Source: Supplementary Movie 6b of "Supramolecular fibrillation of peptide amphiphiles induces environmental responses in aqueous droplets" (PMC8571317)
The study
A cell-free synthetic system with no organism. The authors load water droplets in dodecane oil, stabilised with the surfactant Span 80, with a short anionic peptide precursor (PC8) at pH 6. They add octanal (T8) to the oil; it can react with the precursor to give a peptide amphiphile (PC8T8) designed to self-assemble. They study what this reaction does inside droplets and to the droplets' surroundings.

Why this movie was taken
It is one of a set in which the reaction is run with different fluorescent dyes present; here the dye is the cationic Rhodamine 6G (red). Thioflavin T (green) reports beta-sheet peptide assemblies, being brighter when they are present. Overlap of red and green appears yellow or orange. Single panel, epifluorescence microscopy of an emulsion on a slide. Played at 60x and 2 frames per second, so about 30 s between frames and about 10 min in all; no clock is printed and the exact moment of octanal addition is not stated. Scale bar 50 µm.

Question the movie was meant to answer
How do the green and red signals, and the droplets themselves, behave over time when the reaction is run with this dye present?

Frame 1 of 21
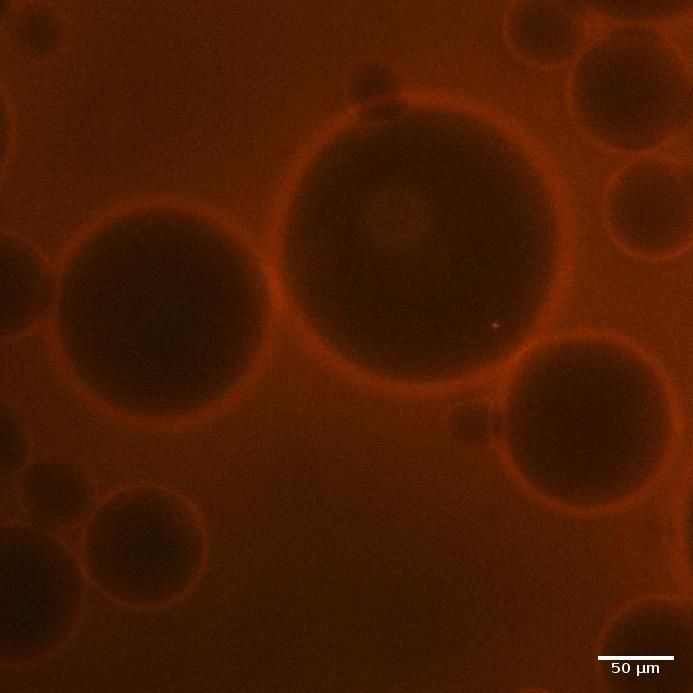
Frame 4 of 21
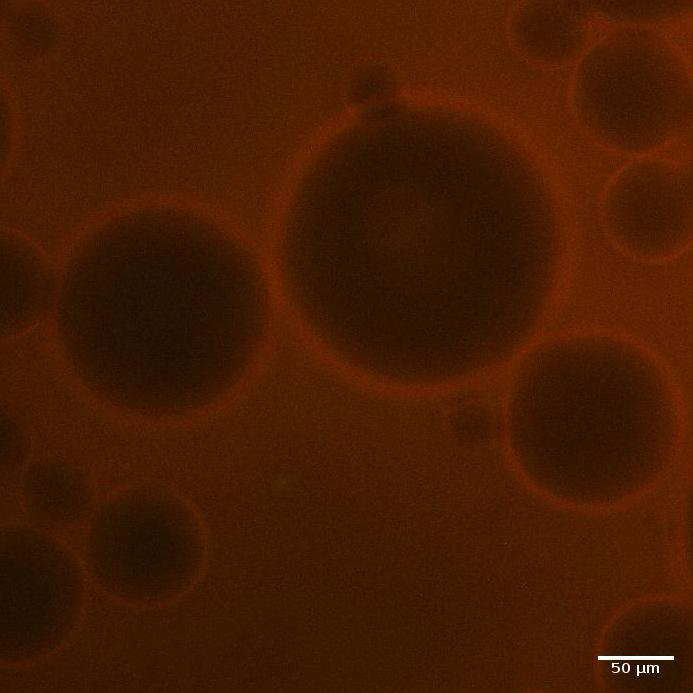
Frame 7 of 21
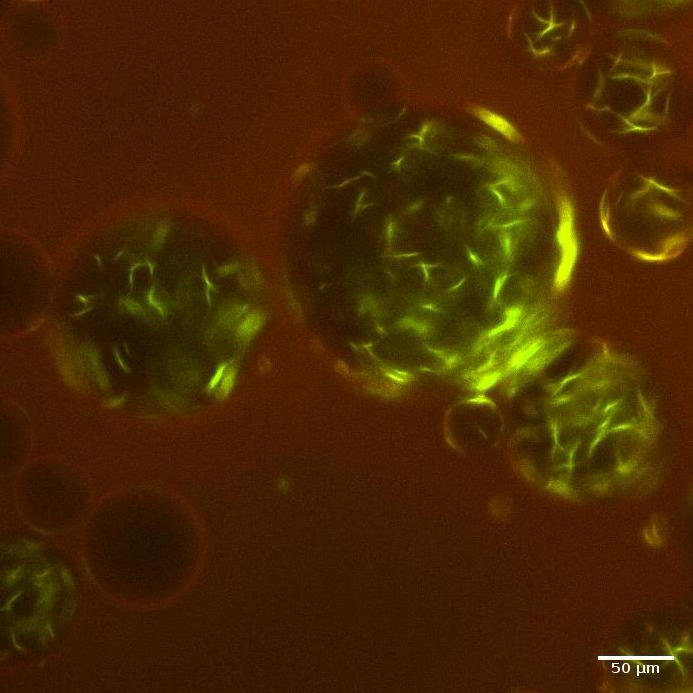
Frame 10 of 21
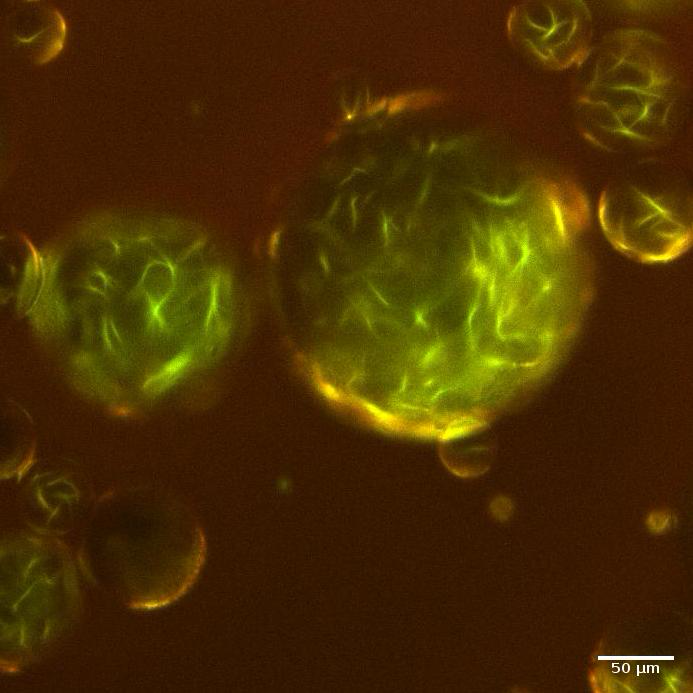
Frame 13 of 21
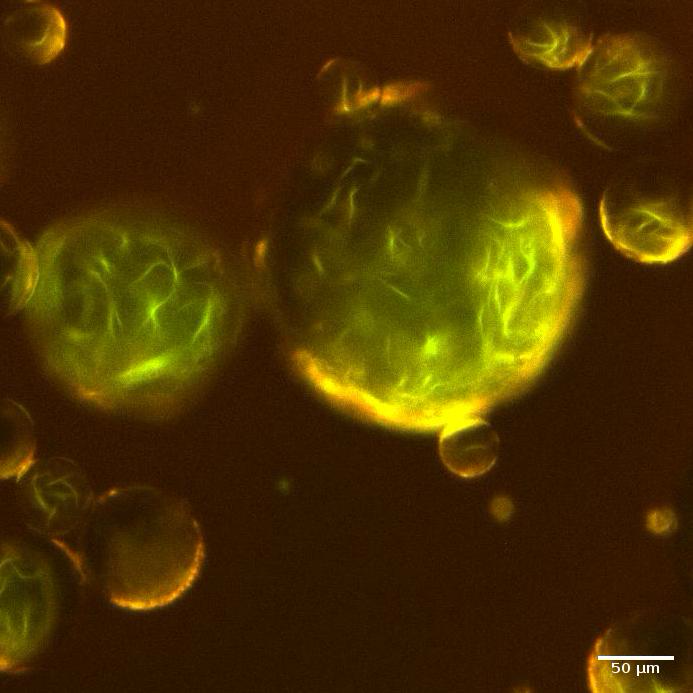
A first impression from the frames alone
A dense, aligned fibre mass forms at the future fusion site one to two steps before fusion. Seen: the neighbour is fibrous at frame 6 while the largest droplet is nearly dark. At frames 7-8 the largest droplet's densest and most aligned bundles lie at the contact, with a banded texture, and by frame 9 the two are one rounded droplet. Inference: assembly at a contact may locally displace or perforate the Span 80 layer, or fibres may bridge the film and trigger drainage, so fusion would be templated by assembly there. The neighbour could also have seeded the larger droplet, or octanal may simply have arrived from that side. One event cannot show cause.

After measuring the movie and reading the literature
Bright fibre mass at droplet contact before fusion
In one pair of water droplets filling with peptide fibres, a dense, aligned fibre band sits at their contact for two frames before they merge; the paper already shows this event and attributes fusion to such bundling, while two of four enriched contacts measured here did not fuse.

The first reader asked whether fibre assembly at a contact makes droplets fuse. The tests that would answer this, a contact-by-contact score, a fast view of the film, and fusion counts without fibres, could not be run here. Cause is therefore untested.

The observation itself is correct, for one event. At frame 6 the lower-right neighbour is full of fibres while the large droplet is at baseline. At frames 7 and 8 the large droplet has fibres throughout, densest where it faces the neighbour: 3.8 and 3.6 times the rest of its rim, and aligned along the interface. By frame 9 there is one round droplet. Two measurements temper this. Alignment is as strong at other parts of the rim, and the brightness is a broad lower-right crescent. The left droplet is also brightest at its lower right at frame 8, where no partner lies. Arrival of octanal from the right probably contributes, although the fitted direction is rough and does not match the crescent exactly.

Five contacts were measured by hand. Four were enriched on at least one side; two of these fused and two did not. The one without measured enrichment did not fuse. A bright contact is thus not sufficient, but these counts leave open that it is necessary or helpful: both fused pairs had an enriched side. In the fused pair of Movie 2 only the small partner was enriched. The unfused contacts are weak controls. One involves a very small droplet beside a bright one, where glare may add signal, and in the other the bright side also faces the octanal source. The measure missed a contact disc visible by eye in the fifth pair. Movies 7b and 8 were judged by eye only, and automatic scoring failed.

The source paper already contains the finding. Figure 3d outlines this same pair before and after fusion, and Figure 3b draws cortical bundling followed by coalescence. Supplementary Figure 8 shows the event at 150, 180 and 240 s. The text assigns fusion to bundling of fibre networks at the cortex of adjacent droplets. Supplementary Figure 11 plots fibre signal peaking at the contact, n=24, and cationic dyes raise mean droplet size most. The reader's bridging idea is close to the authors' own.

What is left is narrow: whether the density at a given contact predicts that contact's fusion. I score the finding low: real, published, with cause unresolved.

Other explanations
1. Fibres at the contact cause fusion by bridging or perforating the film (about 25%; untested). For: timing in 1 of 1 event; both fused pairs measured had an enriched side (2 of 2); authors' view; mean size rises with cationic dyes. Against: 2 of 4 enriched contacts stayed unfused, to the last frame of each movie; in pair A the large partner's facing sector was below its rim (0.49x, 0.70x) while the small partner's was 2.64x, 1.99x; bundles lie parallel to the interface. 
2. Octanal direction alone makes the crescent, contact coincidental (about 15%). For: crescent wider than contact; left droplet. In non-fusing pair C the small droplet's bright side also faces right, towards the source, so C cannot separate the two. Against: Supp Fig 11; the left droplet's later banding at its left-hand contact (1 case); direction mismatch above. 
3. Overlapping projections adding light (about 5% as sole cause). For: epifluorescence. Against: resolved bundles in the band. 
4. Seeding across the contact: not separable, because the neighbour is also nearer the source. The left droplet lit in the same frame as the large one without touching a droplet that was fibrous at frame 6, so seeding is not needed, but is not excluded.

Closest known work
PMC8571317, the source, is the only paper opened: same event, same contact accumulation, same proposed mechanism. Left over: only whether one contact's fibre density predicts that contact's fusion, which neither the paper (as read) nor I tested. Not opened, abstract openings only: PMC12934255 (peptide fibre network in water-in-oil droplets as artificial cytoskeleton; no fusion mentioned in the part shown) and PMC13725418 (protein nanoparticles glue oil droplets together; particles, not fibres). Only titles and abstracts were searched, so absence from print is not shown.

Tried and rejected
Scoring all contacts in Movies 2 and 7b: Hough detection missed many droplets; segmentation found one pair and the script stopped. No population statistic is claimed. The five measured contacts were hand-picked with fixed hand-set circles. The sector measure failed its own positive check in Movie 2 pair B: it read 0.6-1.38 where a thin bright contact disc is visible, so low values, including pair A's 0.49-0.70, are not evidence of absence.

